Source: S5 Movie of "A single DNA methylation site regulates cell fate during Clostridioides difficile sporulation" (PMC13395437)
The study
The authors examine how sporulation is regulated in this anaerobic gut pathogen. Early in sporulation a cell divides asymmetrically into a larger mother cell and a smaller forespore. Sigma factors then switch on in order: σF first, normally in the forespore, then σE in the mother cell. The authors use mutants and live imaging to study the fate of sporulating cells.

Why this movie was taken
It is one of a set comparing wild type, sigF– and sigE– cultures. Here sigE– cells (lacking σE) were first grown on sporulation-inducing medium, then moved to a nutrient-rich agarose pad in a sealed anaerobic chamber at 37 °C. Left: FM 4-64 membrane stain in gray. Right: the same field, membrane stain in cyan merged with phase contrast. The methods give one image every 2.5 min; there are 63 frames, with no printed clock or scale bar. Whether every time point was kept in the file is not stated.

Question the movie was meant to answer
What does each sigE– cell do after return to nutrient-rich conditions, and does this differ between cells that have and have not divided asymmetrically?

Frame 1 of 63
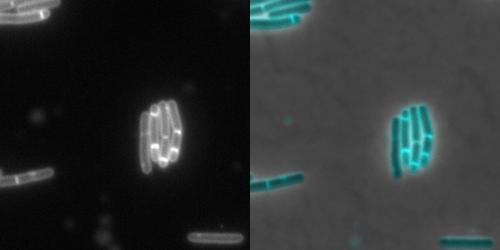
Each of these rods is a *C. difficile* cell caught at a different point between vegetative growth and sporulation. Normally, starvation signals acting through Spo0A lead a cell to divide near one pole. σF then becomes active in the small forespore and signals to the mother cell, where σE drives engulfment and the later building of the spore. *C. difficile* sigE mutants are known to arrest at asymmetric division, often as disporic cells with a septum at each pole or with several septa at one pole, much like *B. subtilis* sigE mutants [PMC3738446]. Here σE is missing, so cells can begin sporulation but should stall after asymmetric division. Returning them to nutrients tests whether they can still resume growth.

At this starting point the field is mixed. In the packed central group, several cells already have polar septa, where FM 4-64 is bright because two membranes lie back to back. One rod seems to have a septum toward each end, probably a disporic cell. A cell at the upper field edge also carries a bright septum close to its visible tip. Bands nearer mid-cell probably mark vegetative division or boundaries between sister cells. The outermost rod of the group shows only a faint band about one-third along its length, and the isolated rod has no clear septum, so these serve as comparisons without polar septa. All are phase-dark and intact; a single frame cannot show which are growing.

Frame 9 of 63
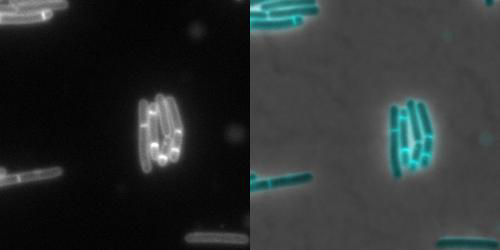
Cells without a polar septum are resuming vegetative growth, while their sporulating neighbours stay almost the same length. Over about 20 min, if no time points were dropped, the outermost rod of the packed group lengthens by roughly a fifth, and its faint band sharpens into a bright septum. This lies about one-third along the rod, and both sides are elongating, so it is probably an off-centre vegetative division. The isolated rod also lengthens, without a septum.

The possibly disporic cell barely extends and keeps both septa. Two paired rods are more telling: in each, the sister lacking a polar septum elongates, clearly in one and modestly in the other, while the sister with one does not. Shared nutrients therefore cannot easily explain the difference. Commitment to sporulation probably does, even without σE, though a longer lag remains possible. Small membrane foci also appear inside one stalled mother cell near its sister boundary; their nature is unclear. All cells remain phase-dark, so arrest has not become lysis.

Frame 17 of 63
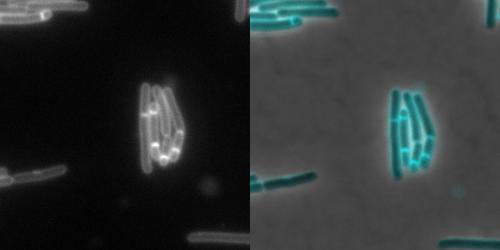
The undivided cells stay in vegetative growth, while those with polar septa remain stalled, so a brief lag now looks less likely. Over another 20 min or so, the outermost rod lengthens by about a fifth again. Its two compartments grow in proportion, supporting an off-centre vegetative division between two active daughters. Near the field edge, a bright septum gives way to two separate, offset poles: the cells have probably cut their shared wall and parted, and the fully visible daughter also lengthens.

The paired rods now agree. In both, the sister without a polar septum gains about a fifth or more, including the one that earlier grew only modestly, while its partner keeps its length and septum. The possibly disporic cell likewise keeps both septa at unchanged spacing. The stalled cells stay phase-dark, so they appear intact; whether they are still metabolically active cannot be seen. The small foci in one mother cell become indistinct, perhaps through a focus change.

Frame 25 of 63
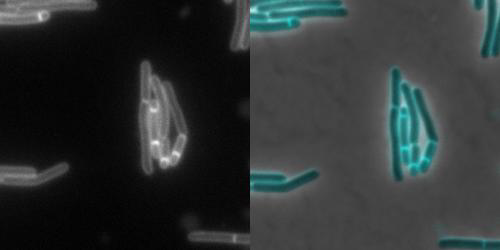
Regrowth now carries undivided cells through a new round of vegetative division, while cells with polar septa stay arrested. The isolated rod, which had no septum, builds a cross-wall well away from its visible pole. The septum goes from undetectable to a sharp FM 4-64 band within about 5 min if no time points were dropped, presumably by FtsZ-guided inward wall synthesis. The rod's other end is out of view, so the exact division site cannot be judged.

The outermost rod grows about a quarter longer, again in both compartments. Its septum then tilts and the daughters become slightly offset, probably as hydrolases begin to cut their shared wall. In both pairs, the sister without a polar septum keeps elongating and its partner does not, spreading the pack apart.

The possibly disporic cell keeps both septa at the same spacing, with no sign of engulfment or reversal. Its continued integrity suggests a stable block rather than rapid death.

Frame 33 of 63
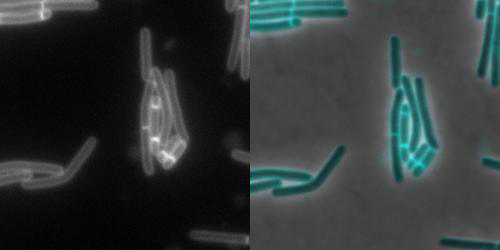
Unequal daughters of the outermost rod are now on different division schedules, which fits division tied to cell size. The longer daughter builds a new septum near its own middle, absent at first and clear within about 10 min, while the shorter one lengthens by about a quarter without a cross-wall. Their old septum gives way to two offset poles, so the shared wall has probably been cut, as the earlier tilt suggested. The isolated rod's visible compartment also lengthens by about a fifth, carrying its septum toward the field edge.

In both pairs, the sister without a polar septum again elongates while its partner does not. The two stalled partners swing abruptly side by side, probably pushed by their growing siblings and hinging at partly split walls. The bright band across them is their two existing polar septa coming into line, not a new division. The possibly disporic cell keeps both septa at the same spacing, and the stalled cells remain phase-dark and apparently intact.

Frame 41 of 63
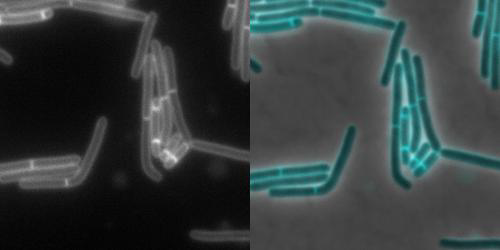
The arrested and growing lineages now part further, as both sisters without polar septa complete their return to vegetative growth by dividing. One builds a faint cross-wall that sharpens within about 5 min if no time points were dropped, and the other follows within another few minutes. Both walls lie near the cell middle, unlike the sporulation septa in their partners. By then each sister is more than twice its length at the start, and the two are similar in size, consistent with division at a threshold size. New septa also appear in two rods of the neighbouring group.

Both compartments of the outermost rod's longer daughter elongate without separating. The shorter daughter lengthens by about a fifth, still without a cross-wall, and swings aside when a growing rod from another group reaches it, so that movement is mechanical. Another growing rod, arriving from outside the field, has just reached the boundary end of one stalled partner.

The possibly disporic cell keeps its septum spacing, and the two stalled partners stay short and phase-dark. Even sisters dividing right beside them have not been matched, which further weakens the idea of a lag. Whether the stalled cells remain viable is still unknown.

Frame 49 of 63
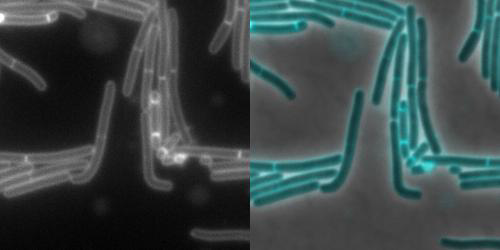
One of the two stalled partners now loses its mother cell, so arrest after asymmetric division is not stable in every cell. The loss comes at about 102 min, if no time points were dropped: within a single 2.5-min interval the mother cell's phase-dark body disappears and FM 4-64 brightens along it. Over the next quarter of an hour the stained membrane crumples into a compact bright mass. This probably reflects sudden envelope failure, with dye reaching internal or collapsed membrane. Autolysis or starvation could have weakened the cell, but a growing rod had reached its boundary end just one image earlier, so mechanical rupture is a serious possibility. The forespore beyond its single polar septum stays phase-dark and membrane-bounded; its viability is unknown.

The other partner still looks like an intact short rod. The possibly disporic cell keeps its septum spacing, though its upper end compartment now looks rounder. In the stalled cell at the upper edge, a transverse band at the far end gives way to an intensely stained body while the mother cell stays phase-dark.

Vegetative relatives continue cycling: the longer daughter's septum splits into offset poles, and one product soon builds another cross-wall. The shorter daughter finally divides too, consistent with a size-linked delay. Rods entering from outside push a separate, tiny phase-dark compartment ahead of them.

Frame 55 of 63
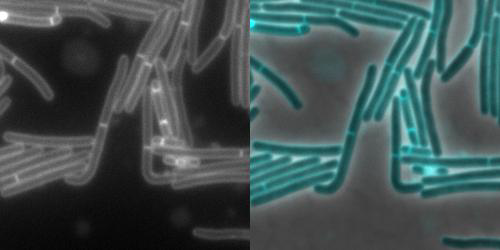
The arrested cells remain split between two outcomes: one has already collapsed, while the others persist. The surviving partner swings to lie flat within about 5 min, making its polar septum and phase-dark mother cell easy to recognise. The possibly disporic cell still keeps both septa at the same spacing while neighbours tilt it. Persistence under this crowding suggests that contact alone need not cause collapse, though the lost cell may have been pressed harder.

In the wreckage, the lost cell's own forespore still lies phase-dark against the bright collapsed membrane. The tiny compartment that came in with the outside rods is now pushed against the other side. It only looks like a second forespore of the same cell: the two began well apart. It may be a forespore or minicell shed by another cell. Near the upper edge, another stalled mother cell stays phase-dark beside its intensely stained far end, so strong staining there has not yet spread into it.

Vegetative growth continues: the hooked rod beside the disporic cell builds a cross-wall within about 5 min, and another bent rod's faint septum sharpens. Daughters in the pack kink at older septa and slide past one another, probably as elongation strains partly cut walls.

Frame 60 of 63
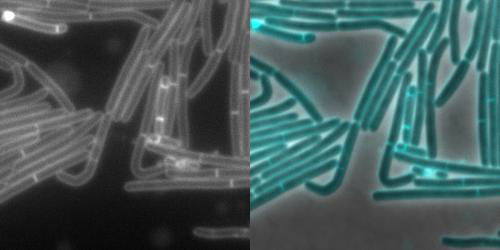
The vegetative lineages keep growing into each other while the asymmetrically divided cells remain arrested. The bent rod beside the spreading pack keeps a sharp septum for most of the interval. It then kinks there and becomes two offset poles within about 5 min, if no time points were dropped, as the pack's tips press against the junction. Hydrolases have probably cut most of the shared wall, with crowding finishing the separation. The hooked rod also bends at its recent cross-wall, and a rod below the wreckage gains a distinct septum.

The possibly disporic cell is tilted but keeps its septum spacing, and the surviving partner stays short and phase-dark. Near the upper edge, the cell with a septum close to its tip also fails to lengthen, which agrees with these two. Its whole length is now in view: an intensely stained, forespore-sized body caps the end opposite the septum, while the mother cell between stays phase-dark. That body may be a second polar compartment that has already failed, or a dead neighbour stuck to the pole. The collapsed mother cell's membrane stays bright, without rebuilding a rod. Its forespore persists but does not grow out, so it may be sealed rather than able to resume growth; the stray compartment beside it does not grow either.

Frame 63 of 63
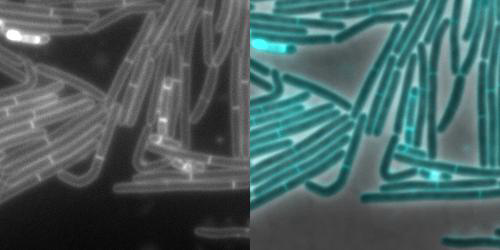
A second asymmetrically divided cell now loses its mother cell: the rod near the upper edge that failed to lengthen. Its far end had already been intensely stained while the mother cell stayed dark. FM 4-64 now spreads from that end along the membrane in one interval and fills the mother cell in the next, within about 5 min if no time points were dropped. The phase-dark body is lost and the rod shortens by nearly half between its far end and the polar septum. The envelope has probably failed, letting dye reach internal membranes, and the loss of length suggests lost turgor. The small compartment beyond the polar septum keeps its size and stays dim and phase-dark, which supports the idea that the septum seals the forespore from the mother cell's collapse. Neighbours flank only one side, so crowding is a less convincing sole cause; damage beginning at the stained far end is another possibility.

The possibly disporic cell still keeps its septum spacing, so collapse is neither universal nor synchronous. Vegetative rods add several septa in the pack, and an upper rod parts at its septum. In this field, undivided cells resume proliferation, whereas the followed cells with polar septa stay arrested or lose their mother cells; none regrows.

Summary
Sporulating *C. difficile* normally divides near a pole; σF then acts in the forespore and σE in the mother cell. These sigE– cells can make polar septa but lack the mother-cell programme, and here their fates separate after return to nutrients. Times assume no dropped frames.

By 20–40 min, cells without polar septa elongate, while those with them keep their length and septa. In two sister pairs, only the sister without a polar septum grows. The isolated rod builds a cross-wall by 60 min, and both growing sisters divide by about 100 min, at more than twice their starting length. Their descendants keep dividing and crowd the field by 155 min.

The arrested cells stay phase-dark and apparently intact for well over an hour. One mother cell collapses within a single interval at about 102 min, just after a growing rod reaches it. Another, whose far end had been intensely stained since about 115 min, fills with FM 4-64 and shrinks at 150–155 min. Both losses probably reflect envelope failure. A possibly disporic cell keeps its septum spacing to within a few per cent, and one stalled sister also persists, without visible engulfment or septum reversal.

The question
The fates do differ. Undivided cells resume vegetative growth and division, whereas the followed asymmetrically divided cells neither elongate nor divide; some later lose their mother cells. Frames 1, 17 and 41 show this best, because sisters sharing the same surroundings diverge. Frames 42 and 62 show the two collapses, and frames 55 and 63 the persisting arrested cells.

The answer is clear for growth in this field, but partial overall. Only a handful of asymmetrically divided cells were followed, some rods leave view, and recording stops near 155 min, so a very late restart remains possible. FM 4-64 cannot establish viability. This movie alone cannot show whether σE loss causes the arrest or collapse. The companion movies help: in wild type (S1), an isolated cell with a polar septum lengthens only slightly over about two hours, whereas in sigF– (S3), a rod with a polar septum roughly doubles its mother-cell length and builds a new cross-wall. Arrest therefore does not seem to require σE loss and may depend on σF, though these are single examples.

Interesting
1. In frame 63, FM 4-64 fills a collapsing mother cell while its small polar compartment stays dim and phase-dark; the mother cell lost at frame 42 also leaves its forespore phase-dark. The septum may seal each compartment from failure of the other. The reverse may occur too: the edge cell's far end stained intensely for over half an hour while its mother cell stayed dark. In the second sigE– movie (S6), one collapse also leaves a dim end compartment, and another stalled cell keeps a bright end beside an unfilled mother cell. Confidence is moderate; the bright end could instead be a dead neighbour. A cytoplasmic fluorescent protein plus a membrane-impermeant DNA dye would test compartment integrity; longer imaging would test outgrowth.

2. In both sister pairs, one sister carries a polar septum, at the pole away from their shared boundary, and the other grows. Recent sisters may commit independently, perhaps with a bias toward old-pole septation. The divergence is clear; the pole bias is tentative from two pairs. Lineage imaging from before sporulation, with a Spo0A-dependent reporter, would test both.

3. The outermost rod's septum lies about one-third along it, yet both compartments grow and divide, the shorter later. Off-centre septation may therefore not itself impose arrest; σF activity might, which fits the regrowing sigF– rod. Regrowth is clear, but this cause is still a guess. A σF reporter, with septum position measured in many sigE– and sigF– cells, could separate position from sporulation state.

